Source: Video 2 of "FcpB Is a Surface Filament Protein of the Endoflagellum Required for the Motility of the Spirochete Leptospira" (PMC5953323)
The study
Leptospira are thin spirochete bacteria with one flagellum attached at each cell pole, enclosed in the periplasm. The authors screened random transposon mutants of the non-pathogenic species Leptospira biflexa and studied one with an insertion in fcpB, a gene of previously unknown function. They compare wild-type, fcpB mutant and complemented cells.

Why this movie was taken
It is the mutant member of a set of three (Video 1 wild type, Video 2 fcpB mutant, Video 3 complemented mutant). Live, unstained cells are in liquid medium made viscous with 1% methyl-cellulose, filmed by dark-field microscopy with a 100x oil objective, so cells appear bright on black; there is no fluorescent marker. Single panel. The printed label reads "fcp2(-)", presumably an earlier name for the fcpB mutant. Frames are about 125 ms apart; the printed clock runs from 0 to 9.741 s. Scale bar 10 µm.

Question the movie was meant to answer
What are the shape of the cell body and its ends, and the movement, of an fcpB mutant cell in viscous medium?

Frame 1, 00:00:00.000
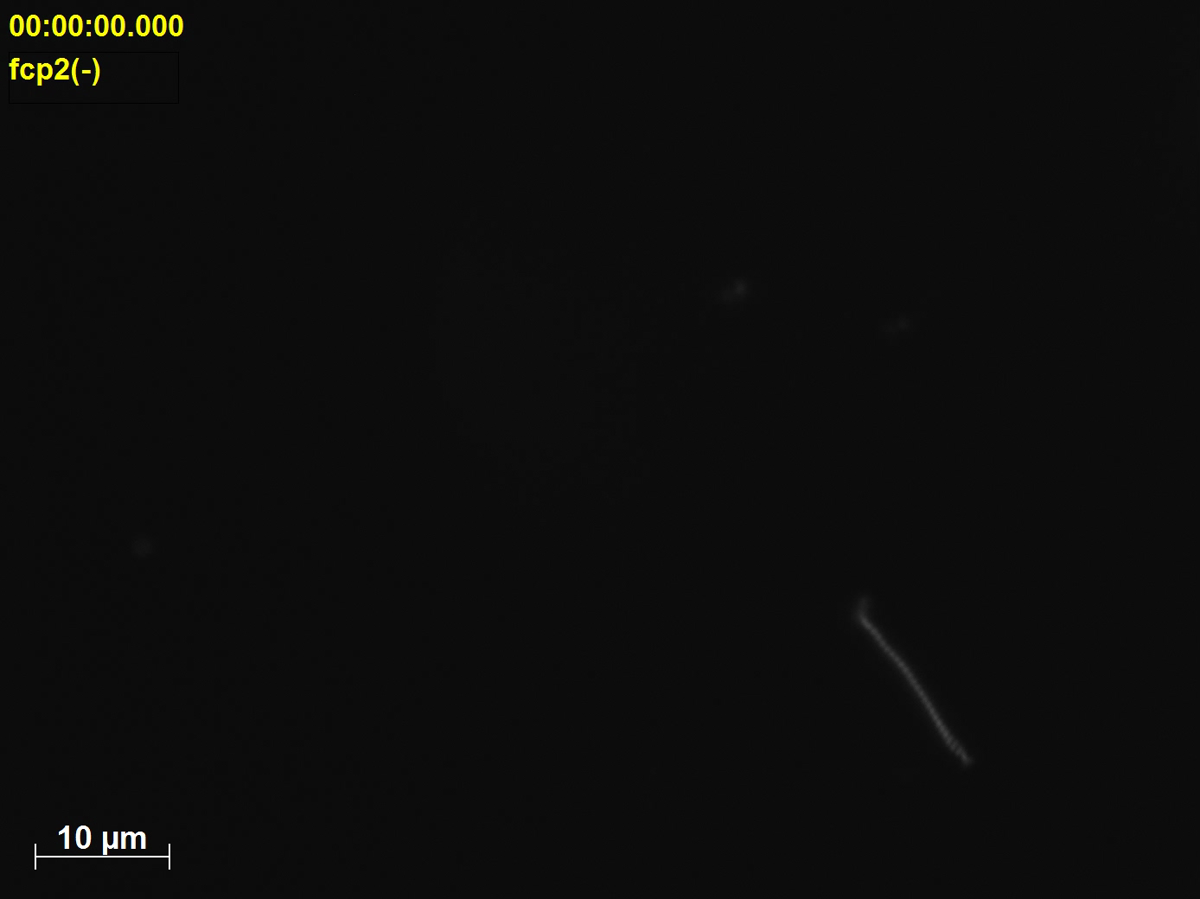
The system is a single *Leptospira biflexa* cell, a thin helical protoplasmic cylinder inside an outer membrane, with one periplasmic flagellum anchored by a motor near each pole. Work on wild-type *Leptospira* shows that these short, coiled filaments bend the cell ends. In a swimming cell the leading end is typically a wide, gyrating spiral and the trailing end a hook (PMC7434897), while the body rolls about its axis and its fine helix screws through the medium. Reversing the motors swaps the end shapes and the swimming direction. Methyl-cellulose adds viscous, gel-like resistance, against which the helix can gain thrust. The experiment asks whether a cell lacking intact fcpB can still bend its ends and convert motor rotation into travel.

At the start, this mutant cell is about 15 µm long and keeps its fine body helix, seen as closely spaced striations, so the basic cell-body coil does not depend on fcpB. The long axis is almost straight, with only a gentle curve. One end turns off in a short, blurred bend, probably tilting out of the focal plane. The last 2 µm of the other end lies in line with the body but shows doubled, oblique striations, so it is probably also bent, along the line of sight. Neither shows a wide spiral. One still frame cannot reveal whether the motors are turning or the cell is advancing.

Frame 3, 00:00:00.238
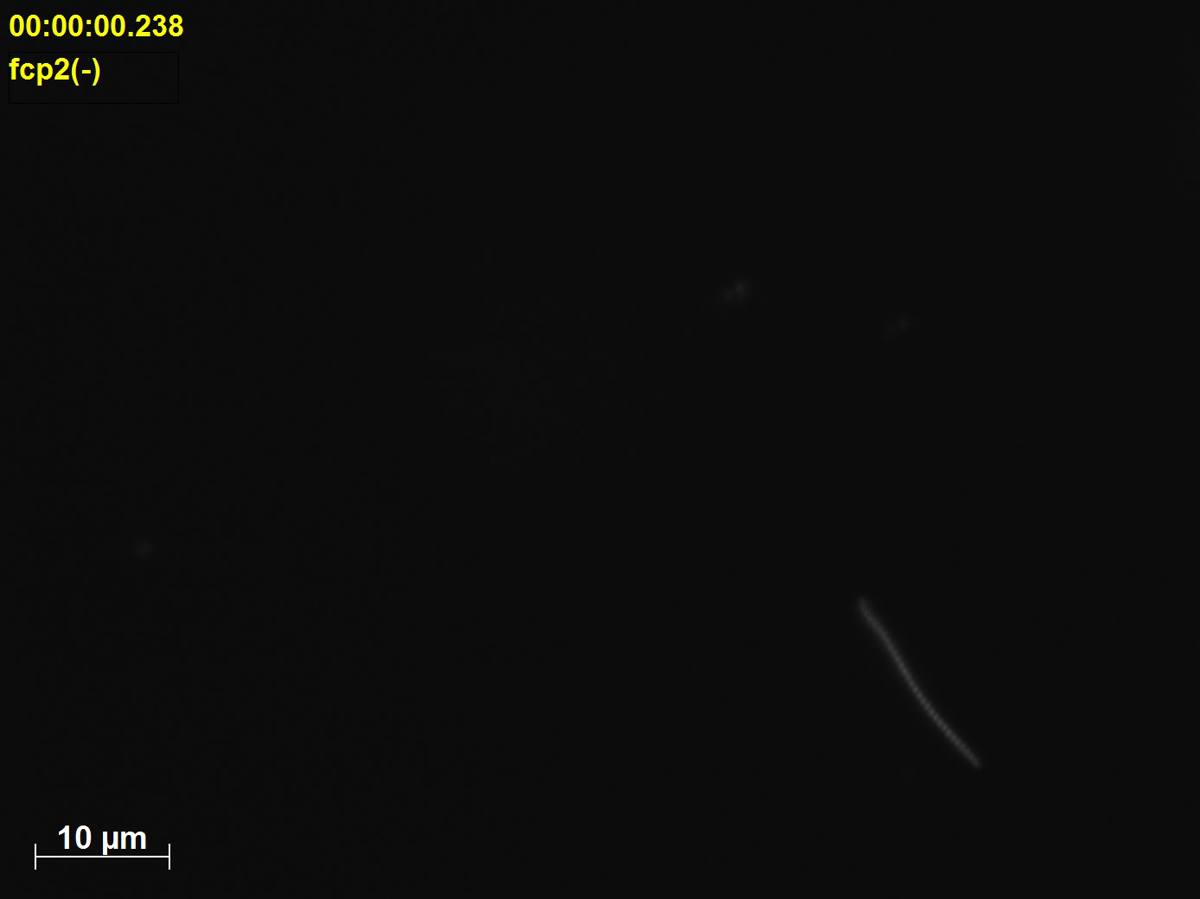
The mutant cell is probably rolling about its long axis while making almost no headway, so at least one motor appears to be turning. Its gentle bow passes through nearly straight to the opposite side within 0.24 s, as expected if a slightly curved rod rotates. Both ends change with it: the end that was bent at the start straightens in projection, while the other forms a short hook near 0.11 s and then lies nearly in line with the body. That second end was therefore probably bent out of the focal plane in the first frame, rather than truly straight. Active flexing of the ends could also contribute, and sampling every 125 ms is too coarse to give the direction or rate of rotation.

The fine body helix persists, and the cell stays within about half a micrometre of its starting place. No wide, gyrating spiral has appeared at either end, so the bends seen so far are small and local. This interval is too short to judge net swimming.

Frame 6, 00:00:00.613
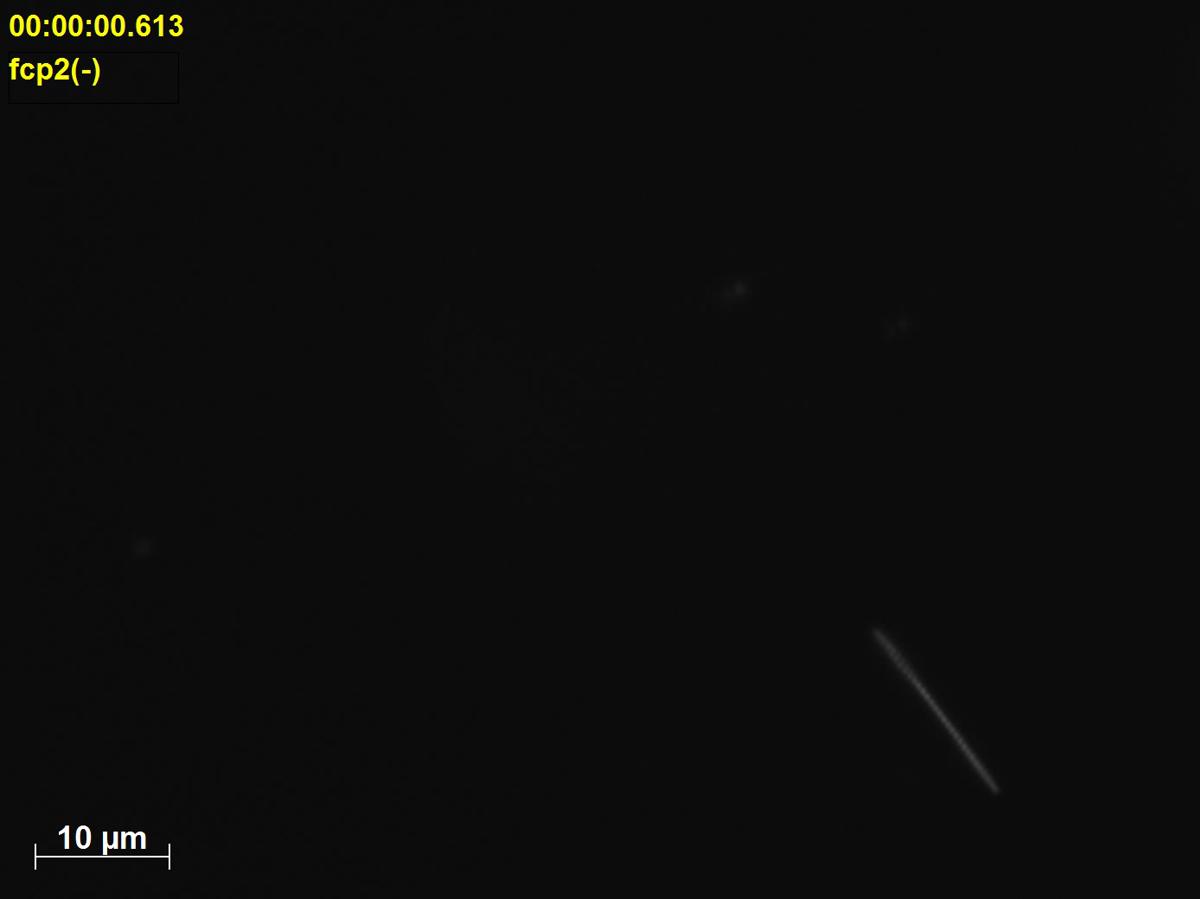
The mutant cell is now travelling, so it has not lost all ability to move. Over 0.375 s both ends shift about 2.4 µm in the same direction along the body axis, in fairly even steps, giving roughly 6 µm/s. The earlier impression of almost no headway therefore applies only to the first quarter second. Movement along the axis fits the rolling fine helix screwing through the methyl-cellulose. Slow fluid drift is less likely but not excluded, because the stationary specks may be stuck to the glass.

The leading end stays nearly straight, with no wide gyrating spiral. The trailing end kinks briefly near 0.36 s, then lies in line with the body but looks broad and blurred, probably from turning or tilting out of focus. The body's bow also flattens, again consistent with rolling. Probably the motors still deliver torque, while the flagella bend the ends only weakly. This short run cannot show whether the progress is sustained.

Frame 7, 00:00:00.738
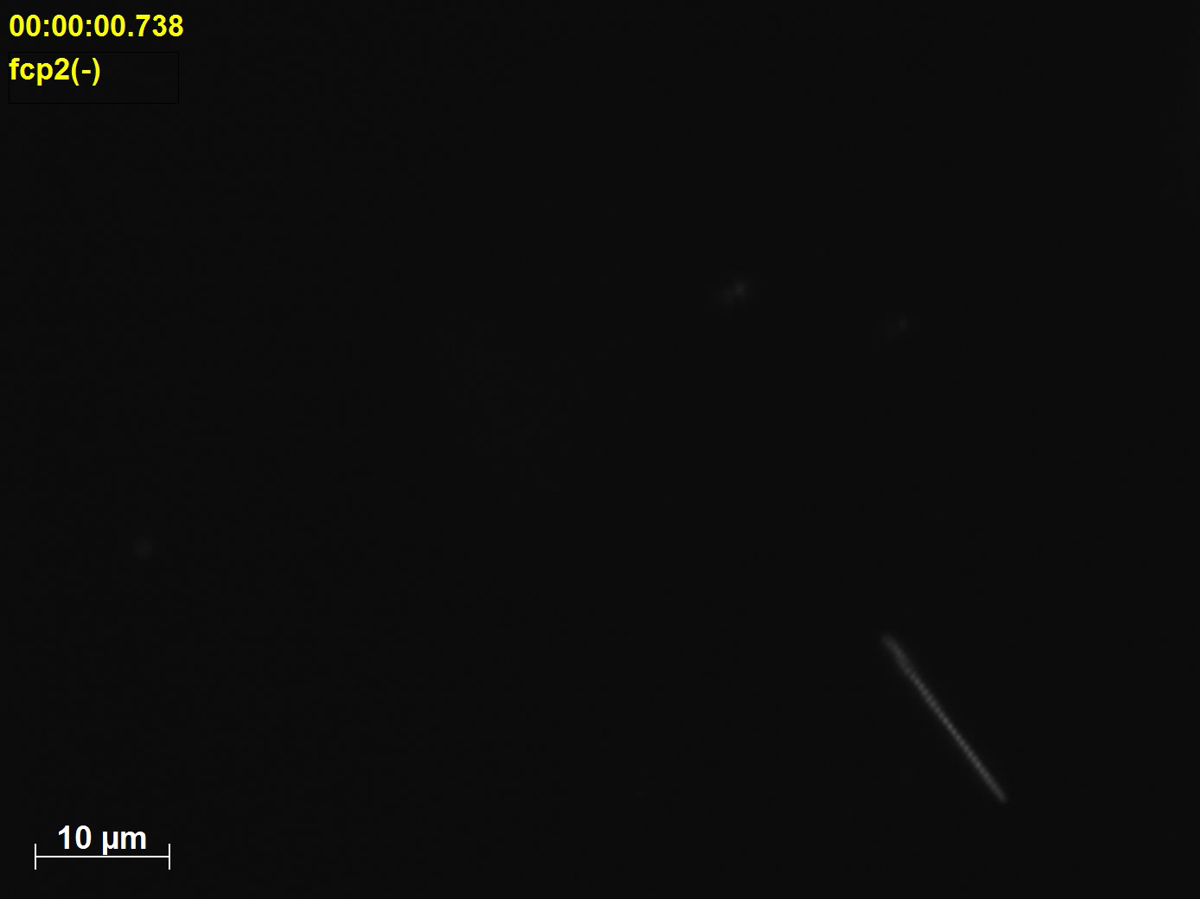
The mutant cell keeps swimming in the same direction at about the same speed. Both ends advance roughly 0.85 µm in 0.125 s, between 6 and 7 µm/s, so the run has now lasted about half a second. The striations of this cell's body helix repeat every 0.52 µm, close to the roughly 0.6 µm pitch reported for *Leptospira* (PMC5892894). If the cell screwed through the methyl-cellulose without slipping, it would turn about one and a half times between frames, or about 12–13 times per second, and more often with slip. This sampling therefore cannot show the rolling directly.

The body is almost straight and its regular fine helix is sharply resolved along most of its length. The leading end still follows that line without a gyrating spiral. Only the last 2 µm or so of the trailing end departs from it, forming a shallow, blurred kink again, probably a small bend carried around as the body rolls. Weak bending by the polar flagellum would fit, but the frames cannot show the filament itself.

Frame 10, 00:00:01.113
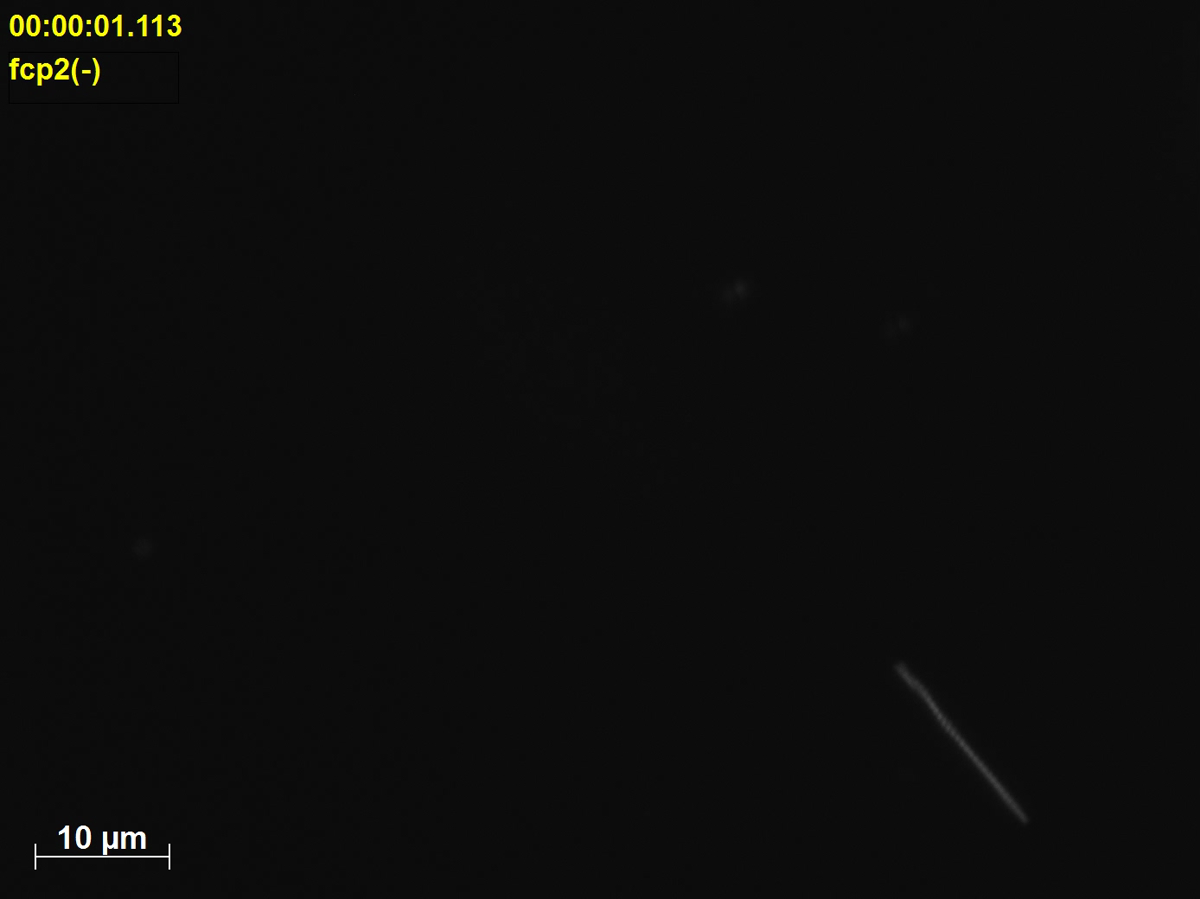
The mutant cell sustains its run, so it still converts motor torque into travel even though its leading end does not form a gyrating spiral. Both ends advance about 2.3 µm in 0.375 s, in even steps of roughly 0.8 µm. That keeps the speed near 6 µm/s, and the run has now lasted almost 0.9 s with no reversal. The heading turns by only about 3°, and the cell still moves nearly along its own axis, which favours self-propulsion over drift without excluding it.

The trailing end is almost straight at 0.86 s, then blurs and kinks again, with a small step about 2 µm from the tip by 1.11 s. A small fixed bend rolling in and out of view would explain this, and so would weak flexing by the flagellum; the sampling cannot separate them. The fine body helix persists. Probably its rotation supplies most of the thrust, but whether 6 µm/s is slow needs the wild-type movie.

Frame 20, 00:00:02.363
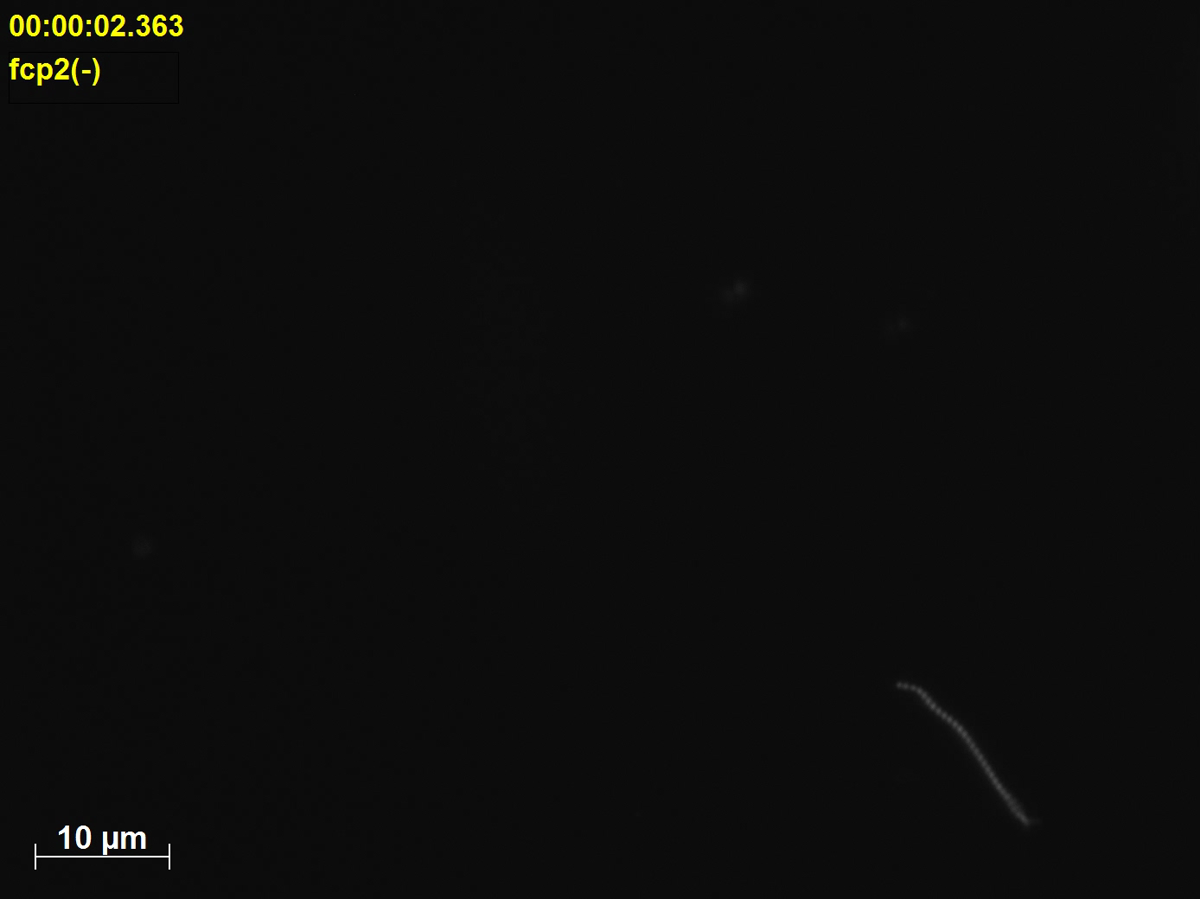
The mutant cell stops travelling but keeps changing shape, so at least one motor is probably still turning. Its leading end advances only about 0.6 µm by 1.36 s, as its straight tip turns aside, then stays nearly in place for a second. A halt like this makes steady fluid drift a poorer explanation for the earlier run.

The trailing 1.5–2 µm bends to one side at 1.36–1.49 s, to the other at 1.61 s, back at 1.86 s, over again at 1.99–2.11 s, and back by 2.24–2.36 s. Changing side every quarter second or faster is what a rolling or continually driven hook would do, though the true rate may be higher than this sampling shows. The leading end now bends too, and the body bows one way near 2 s and the opposite way at 2.36 s, as a rolling, curved cell would. In other work, *Leptospira* stalls when both motors turn in the same sense as seen from outside the cell (PMC7065911). Here the motors may likewise be working against each other, though the leading end catching on something could also stall the cell and bow it.

The earlier reading of only slight end bending was too strong: both ends can form short hooks, but no wide gyrating spiral has appeared. The fine helix continues into the trailing hook.

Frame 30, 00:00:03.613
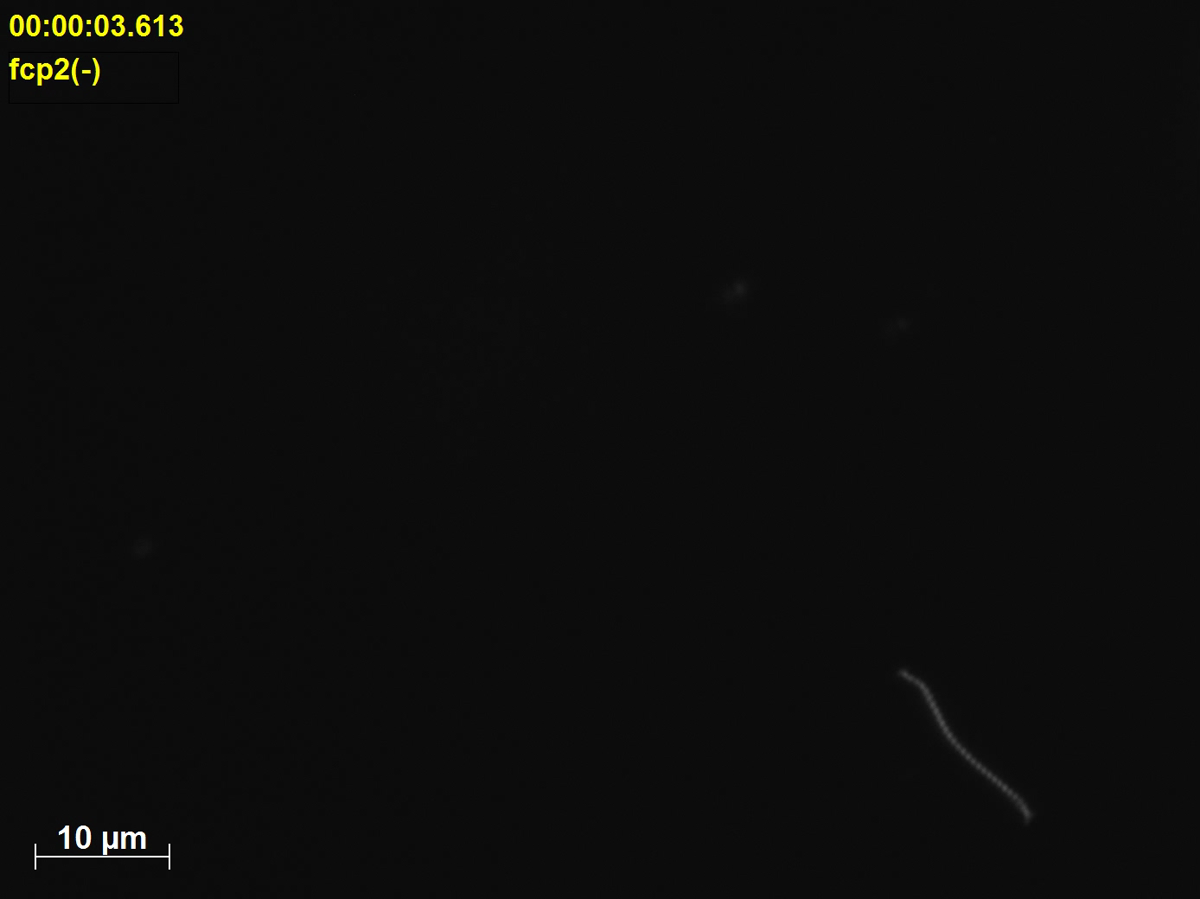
The mutant cell makes a brief advance in the opposite direction, then loses most of it again, so its stall is not simple immobility. From 2.86 to 3.11 s it backs up about 1.2 µm along its axis toward the end that trailed in the first run. That end, hooked at 2.86 s, is straight at 2.99 s as the movement begins, and is hooked again by 3.24 s. A short reversal of that pole's motor would explain this, with straightening and travel going together. The cell then returns about 1 µm by 3.49 s, more slowly and with both ends hooked. Weak drive from the other pole could do this, or elastic recoil of the methyl-cellulose; the frames cannot separate them. The movement rules out a firm attachment.

Before and after this excursion the poles stay mechanically active without net travel. The two terminal hooks point to opposite sides at 2.61, 2.74 and 3.24 s, but to the same side at 3.36 and 3.61 s. Hooks set at different angles around a rolling body could appear this way, and so could ends that bend or turn independently. The changing bow of the body suggests that it rolls, flexes under opposing torques, or both. The hooks remain short, about 1–2 µm, with no wide spiral, while the fine helix persists.

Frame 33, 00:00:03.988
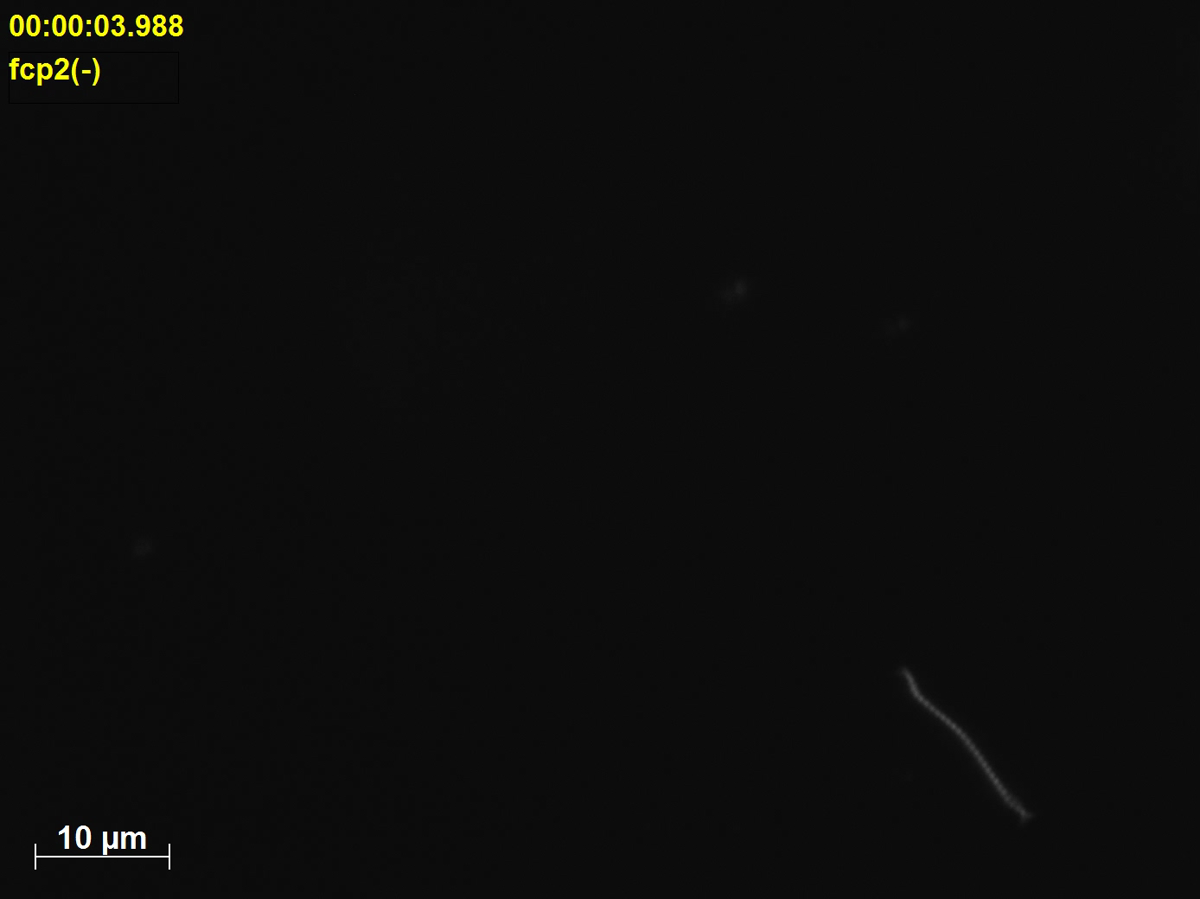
The mutant cell is stalled again after its brief excursion, but it is still mechanically active and is probably rolling in place. Its ends finish within about half a micrometre of where they were at 3.61 s, while its shape at 3.99 s is close to a mirror image of that earlier one: the hooks have switched to the opposite side and the bow of the body has reversed. An odd number of half-turns would produce this, and the nearly straight body at 3.74 s fits a curved cell seen edge-on.

The ends do not switch together: one has crossed over by 3.86 s, while the other still shows a small double bend and crosses only by 3.99 s. Hooks set at different angles around the axis would cross at different moments as the cell rolls, so a rigid rolling shape can account for this; independent end bending remains possible. Opposing polar torques could explain the stall, or a loose tether; neither end forms a wide spiral.

